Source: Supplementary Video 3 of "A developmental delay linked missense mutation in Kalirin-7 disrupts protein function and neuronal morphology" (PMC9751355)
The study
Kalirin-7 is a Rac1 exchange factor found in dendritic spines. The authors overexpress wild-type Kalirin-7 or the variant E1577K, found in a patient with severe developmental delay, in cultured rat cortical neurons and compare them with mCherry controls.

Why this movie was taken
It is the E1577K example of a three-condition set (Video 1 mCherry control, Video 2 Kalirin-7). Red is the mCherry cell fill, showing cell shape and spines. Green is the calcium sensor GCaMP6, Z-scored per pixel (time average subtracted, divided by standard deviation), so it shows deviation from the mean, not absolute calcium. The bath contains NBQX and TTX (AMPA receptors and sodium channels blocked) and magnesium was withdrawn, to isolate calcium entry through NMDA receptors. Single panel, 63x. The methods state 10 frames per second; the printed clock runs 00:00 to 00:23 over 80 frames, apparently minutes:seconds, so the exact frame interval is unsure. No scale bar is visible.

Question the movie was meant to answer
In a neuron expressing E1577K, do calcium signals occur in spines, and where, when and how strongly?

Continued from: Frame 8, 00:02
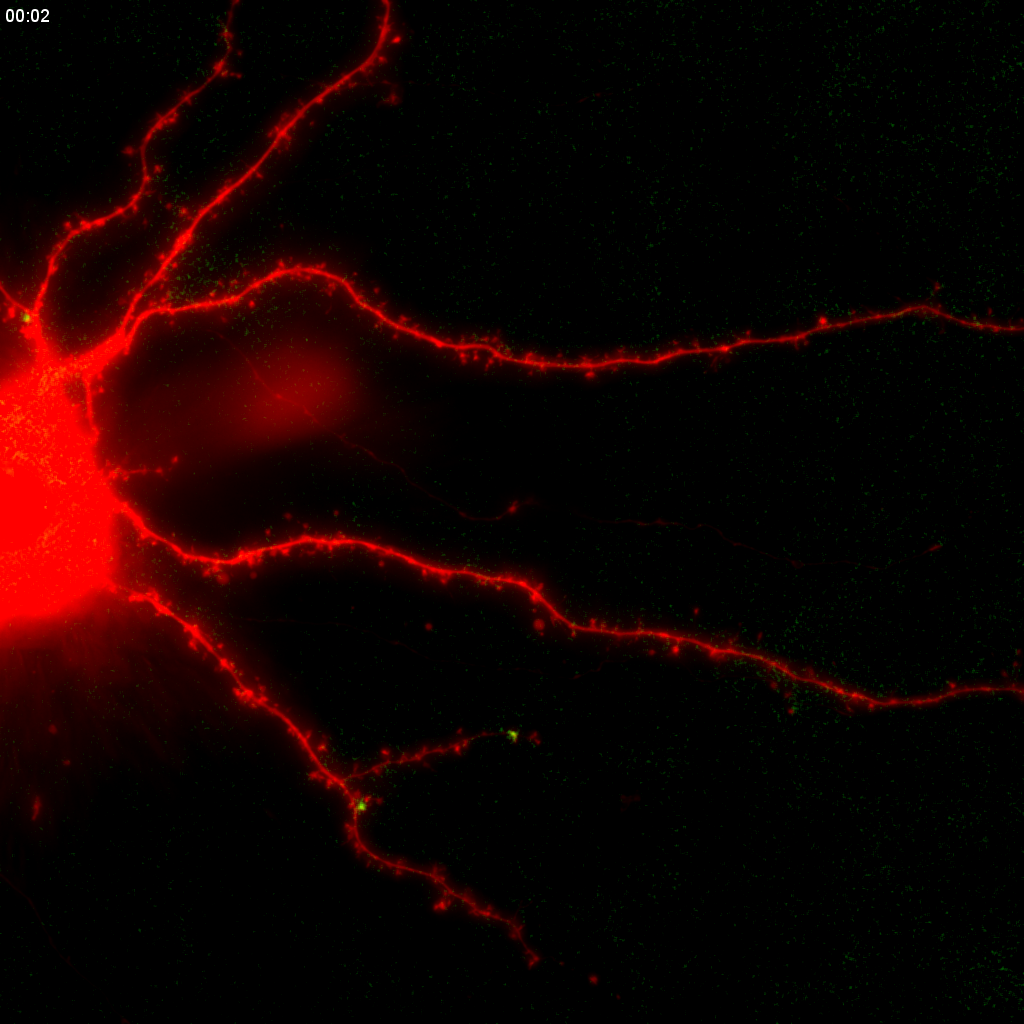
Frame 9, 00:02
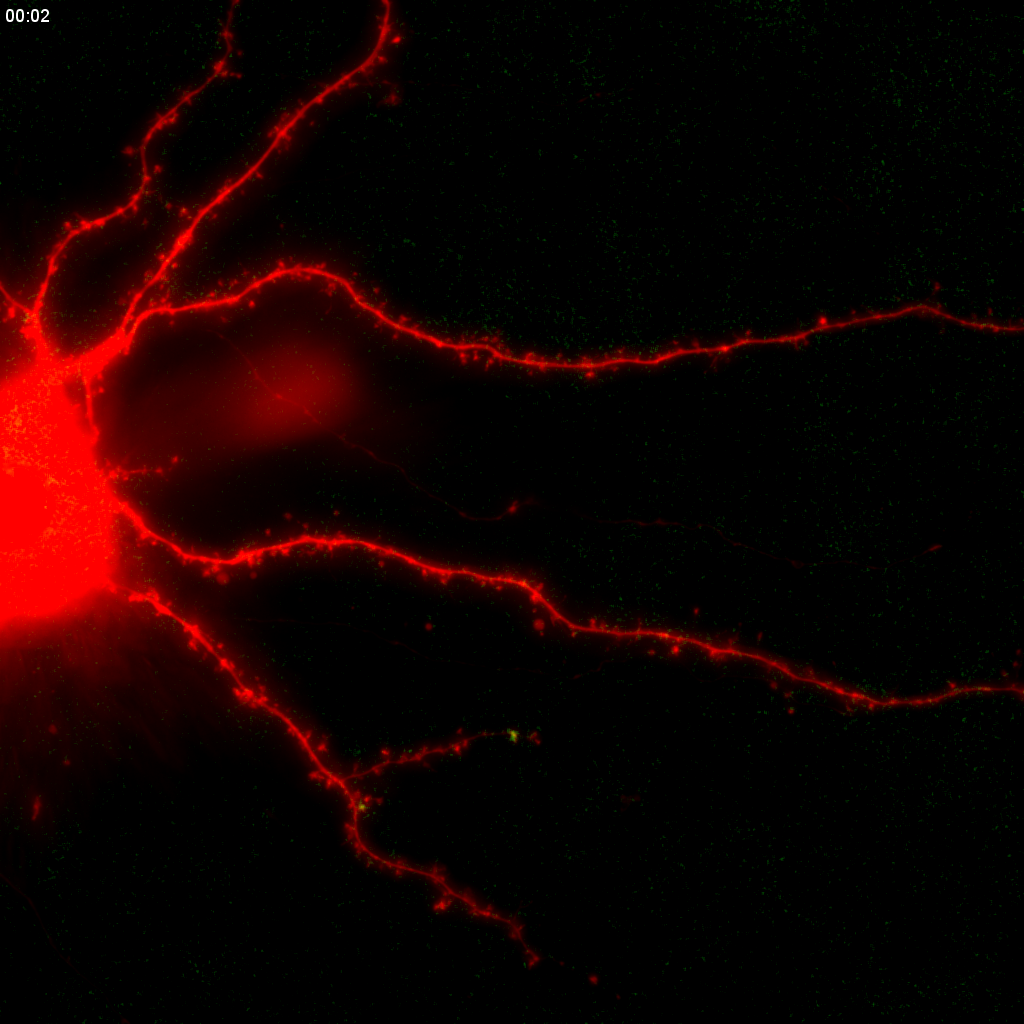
Both active spines on the lowest dendrite are now clearing their calcium. The spine past the branch point, which rose first, has about two fifths of its peak GCaMP6 signal left two frames after its onset. The one near the side branch's tip rose a frame later and keeps about three quarters. This staggered rise and fall at fixed places supports two separate NMDA receptor events. Their decay probably combines channel closure, calcium removal by pumps and buffers, and slow unbinding from GCaMP6. The shaft between them never brightened, so any calcium escaping through the necks was too dilute to detect.

No new spine event is evident elsewhere. The point at the base of the thin upper dendrite has dropped to about a third of its height at the same spot, which looks like the tail of a real, brief synaptic event. The haze near the proximal upper and distal lower dendrites has also faded, and the distal upper dendrite still shows only speckle.

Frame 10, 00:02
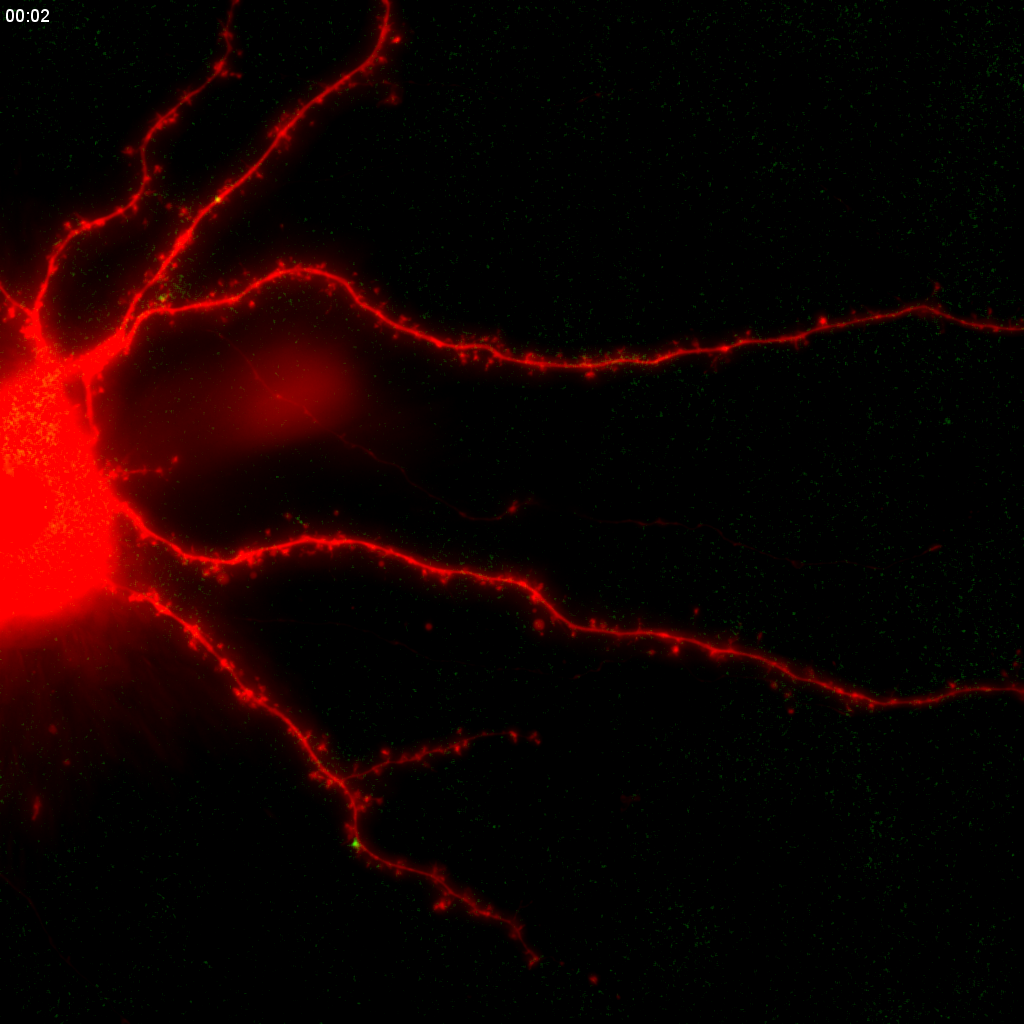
A third synapse on the lowest dendrite has now taken up calcium. Slightly farther from the soma than the spine past the branch point, where the dendrite bends, GCaMP6 jumps from background to a strong, compact signal within one frame. Its neighbour was already well into its decay in the previous frame and the shaft between them stays dark, so leftover calcium spreading along the dendrite is an unlikely source. A new vesicle release opening NMDA receptors fits better, though one axon contacting several of these spines could explain the cluster.

Both earlier spines on this dendrite have returned to background. The first event lasted three frames and the second two, so they overlapped in time but stayed separate in space.

A smaller point appears on one of the proximal upper dendrites, over the shaft, so it could be a spine lying above or below it, a shaft synapse or noise. Between the bases of those dendrites, where earlier frames showed haze, a compact rise now stands out, probably in a spine there. The distal upper dendrite still shows only speckle.

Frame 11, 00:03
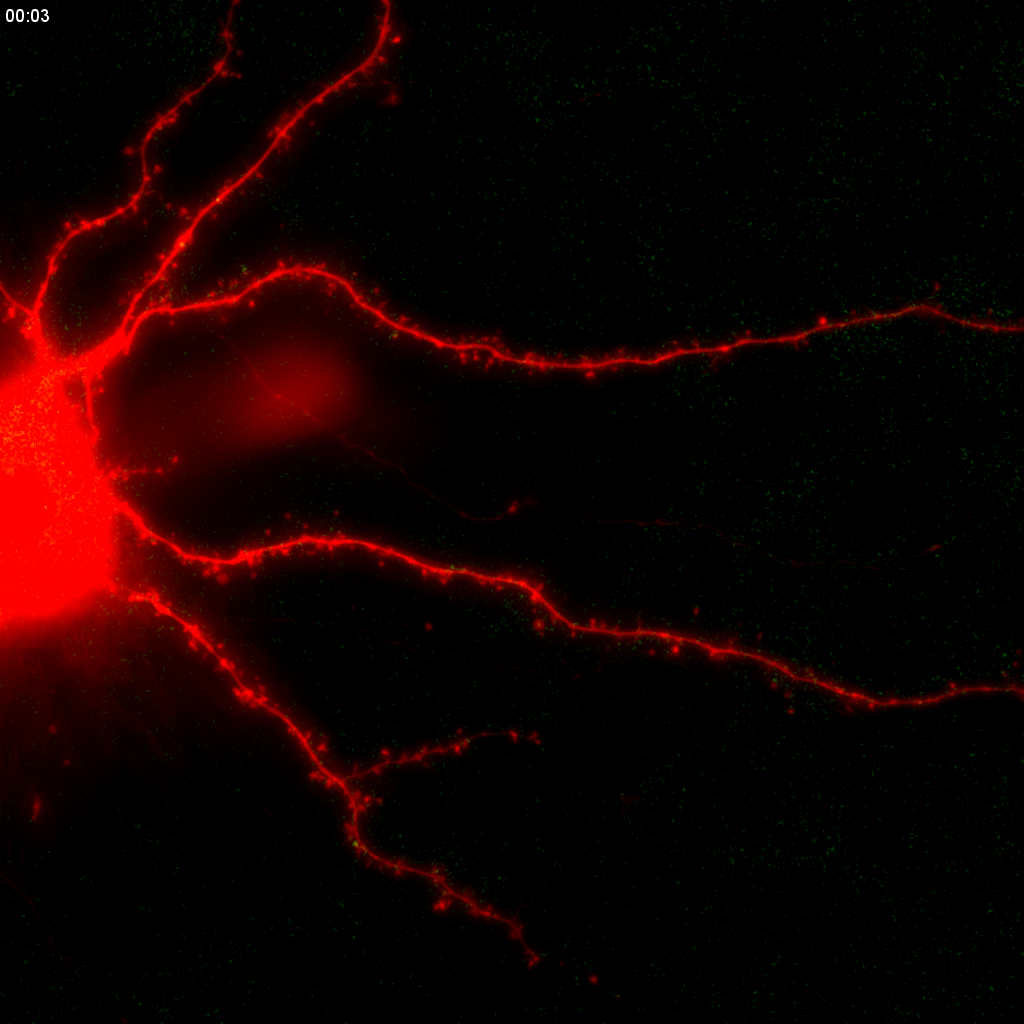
The third active spine on the lowest dendrite is clearing its calcium: its GCaMP6 signal has dropped to about two fifths one frame after its sharp onset, while the shaft on either side stays dark. A fall at the same place supports a brief NMDA receptor event over noise. It falls faster than the spine past the branch point, which kept about four fifths of its signal after one frame and took two frames to fall this far. Receptors may have stayed open for less time here, or calcium may leave this head faster; alternatively the frames sampled the two events at different phases.

No strong new spine event has replaced it. A few faint points lie beside the proximal upper dendrites and the long upper dendrite, including one past its crest, all barely above noise. The one past the crest is well away from the site active at about one second, so it gives no evidence of repeated release there. Farther out, a weak, grainy elevation has gathered around the distal part of this dendrite. It spreads well beyond the mCherry outline on both sides and picks out no spine, so an out-of-focus process or blurred shaft signal is likelier than synaptic entry there. The haze near the proximal dendrites has mostly faded.

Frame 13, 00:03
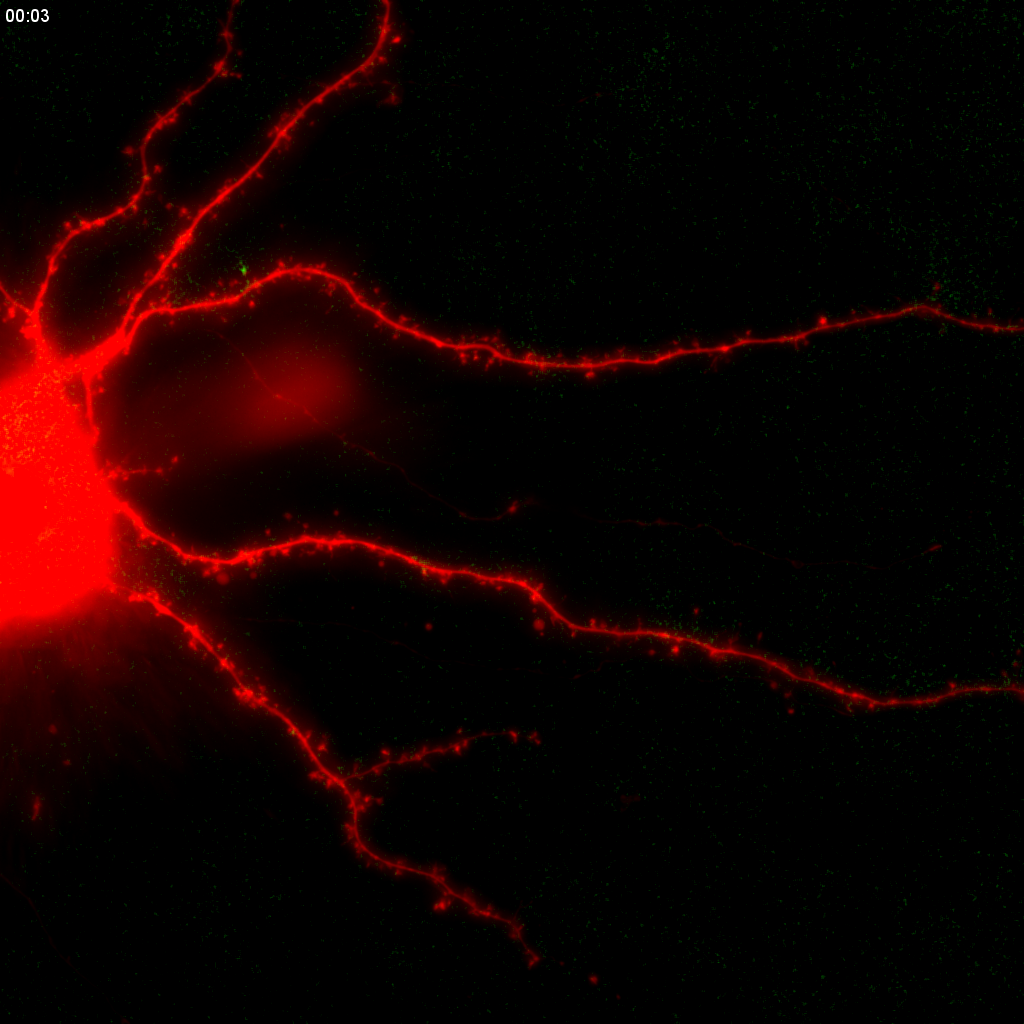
A synapse beside the proximal part of the long upper dendrite, before its crest, has taken up calcium. GCaMP6 was only a trace there two frames ago; it climbed within a frame to a bright, compact peak and has begun to dim slightly. A rise and fall at one fixed spot fits glutamate from a spontaneously released vesicle opening NMDA receptors. The trace beforehand may be the start of the event. The signal sits off the shaft with little mCherry beneath it, and a much fainter trail reaches from it toward the shaft. A long, thin spine with a little leakage into its neck is therefore likely, but a process from another cell is possible.

The third spine on the lowest dendrite has now emptied, again without its shaft brightening. The faint point past the crest has also gone. Around the distal upper dendrite, the grainy elevation has weakened and contracted toward the far bend, still picking out no spine, which weakens any case for synaptic entry there.

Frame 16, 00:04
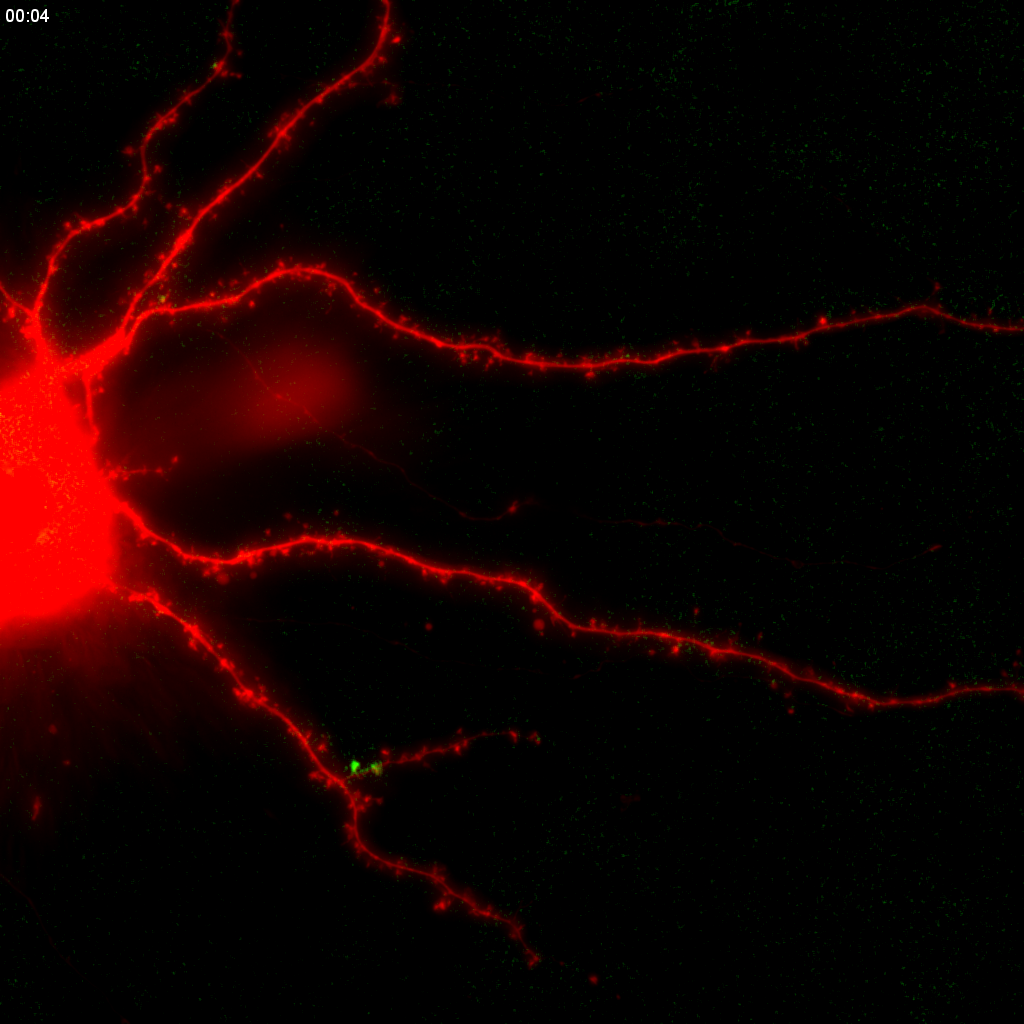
Calcium has entered strongly at the base of the side branch on the lowest dendrite, the largest response there since the spine past the branch point. GCaMP6 jumps from background within one frame in a spine-sized spot, with a weaker signal at a neighbouring spot a little farther out on the branch. Calcium, or calcium-bound GCaMP6, may be leaking through the spine neck into this thin branch, where a small volume would dilute it little; two neighbouring synapses active together would look similar.

A spot at the branch's extreme tip rose a frame earlier and is already nearly gone. The shaft between tip and base stayed dark, so a travelling calcium wave is unlikely. This tip spot lies a few spine widths beyond the spine active at about two seconds, over a separate mCherry-filled head, so a different synapse probably released.

The compact site between the bases of the proximal upper dendrites, active about 1.5 s ago, has signalled again at the same spot for two frames, which is good evidence of repeated release there. The synapse before the long dendrite's crest has emptied, and the distal upper dendrite still shows only speckle.

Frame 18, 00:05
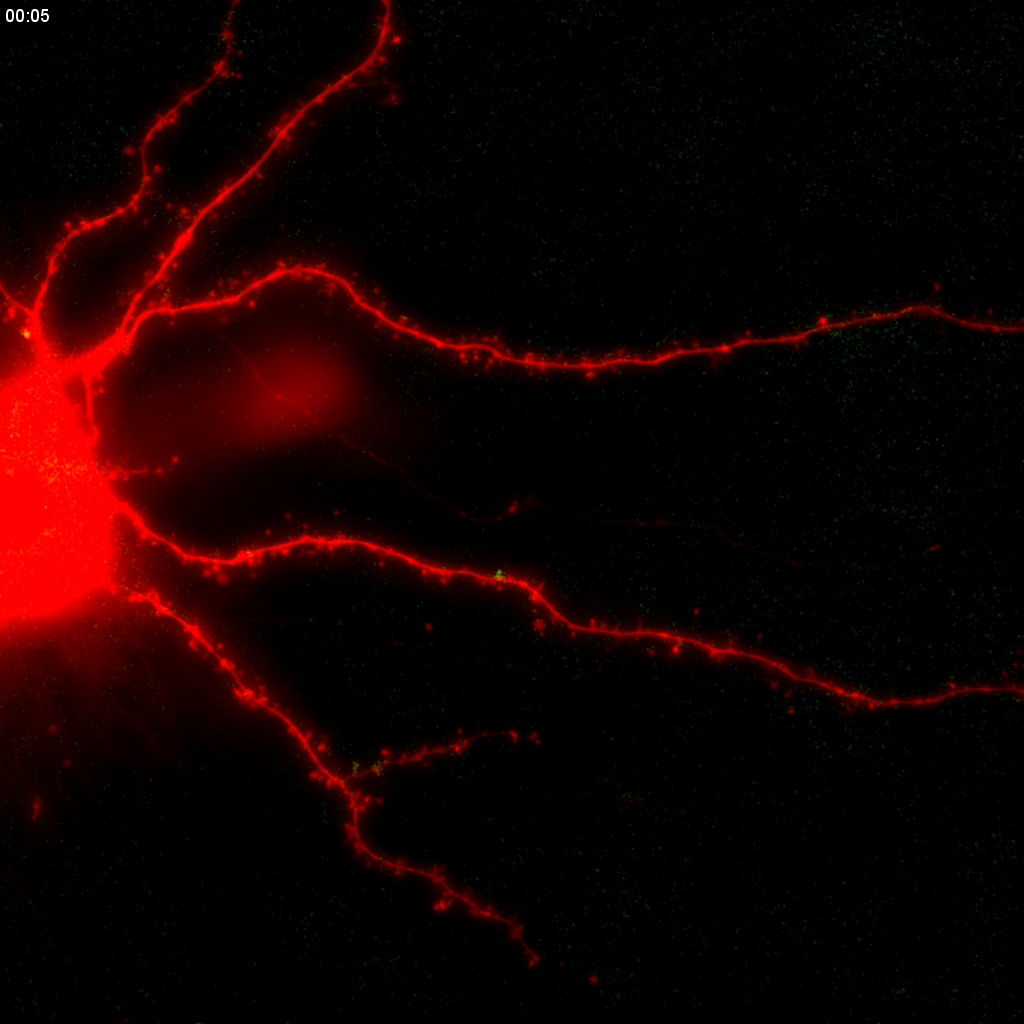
Calcium at the base of the side branch spread before it cleared. The neighbouring spot, weak at first, brightened as the original spine began to fade, until it slightly exceeded it, and signal briefly bridged the short stretch between them; now both keep only a trace. This sequence fits calcium, or calcium-bound GCaMP6, escaping from the first spine into the thin branch, but a second release onto the neighbour is equally plausible, because passively spread calcium should normally be weaker than its source and Z-scoring hides absolute amounts. The rest of the branch stayed dark, so even this larger response did not become a travelling calcium wave.

A new synapse has probably taken up calcium on the lower dendrite just before its bend, where GCaMP6 rises within one frame in a small spine at the edge of the shaft. Another compact rise has appeared near the base of the thin upper dendrite. It lies a spine width or two from each of the two points active there before, so several neighbouring synapses at this base are probably being released onto, rather than one repeatedly. The haze around the distal upper dendrite still picks out no spine.

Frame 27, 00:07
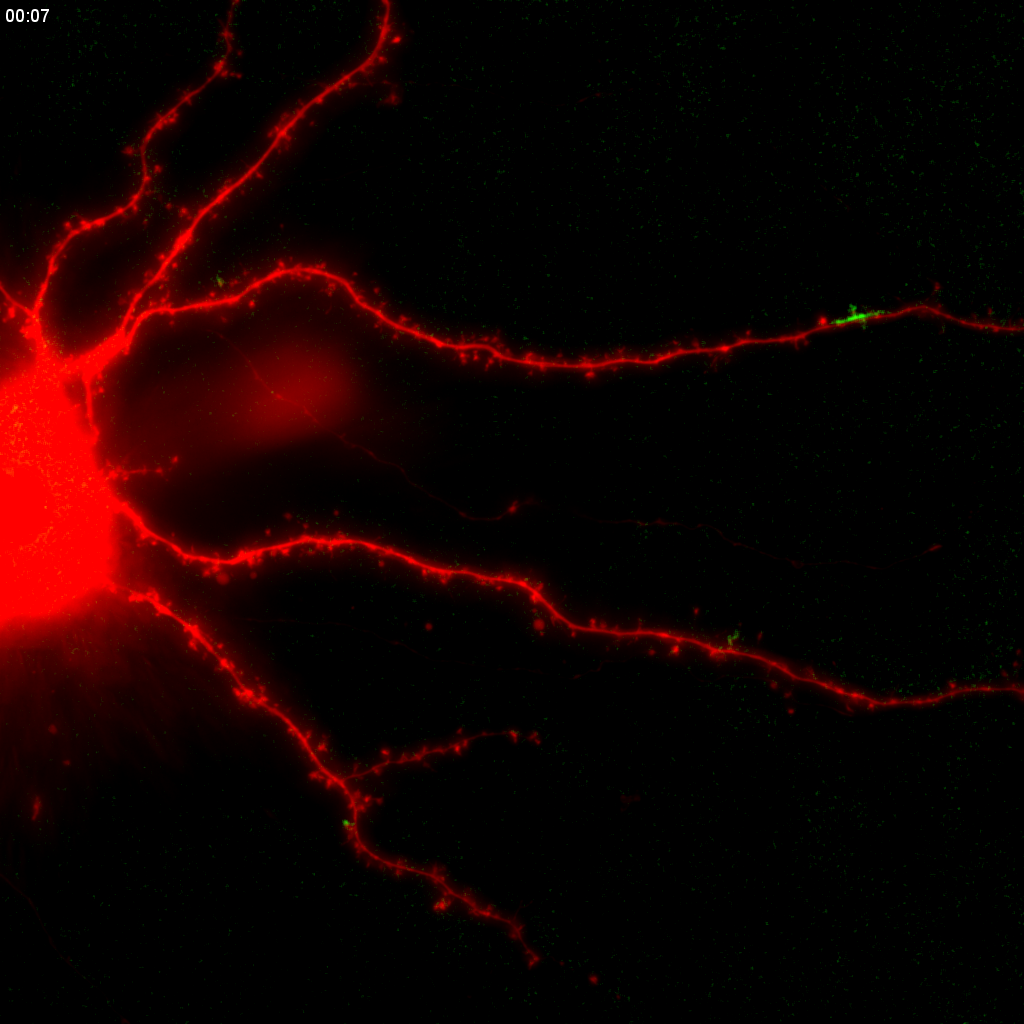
A stretch of the distal upper dendrite has taken up calcium, the first clear event there and one of the strongest so far. GCaMP6 jumped from background within one frame in the shaft and in a small spine-like protrusion on it, and it is still at peak a frame later, covering a length of five or six spine spots while the rest of the dendrite stays dark. The shaft signal is the stronger of the two from the start. A synapse directly on the shaft, or several neighbours active together, would fit at least as well as leakage from this one spine through a short or wide neck. Calcium release from internal stores or voltage-gated calcium channels, which TTX spares, may add to it. Z-scoring favours rare events in quiet pixels, so absolute size is unknown.

Other synapses signalled and cleared meanwhile. A stretch of the thin upper dendrite stayed elevated for five frames, about 1.5 s by the clock, the longest event so far and again spread along the shaft. The strongest point lay where the proximal upper dendrites diverge, and sites at and past the long dendrite's crest also lit up. The synapse before that crest signalled again exactly where it had at about three seconds, good evidence of repeated release. Smaller rises now mark a spine past the lower dendrite's bend and one below the lowest dendrite's branch point. Both side-branch sites have emptied.

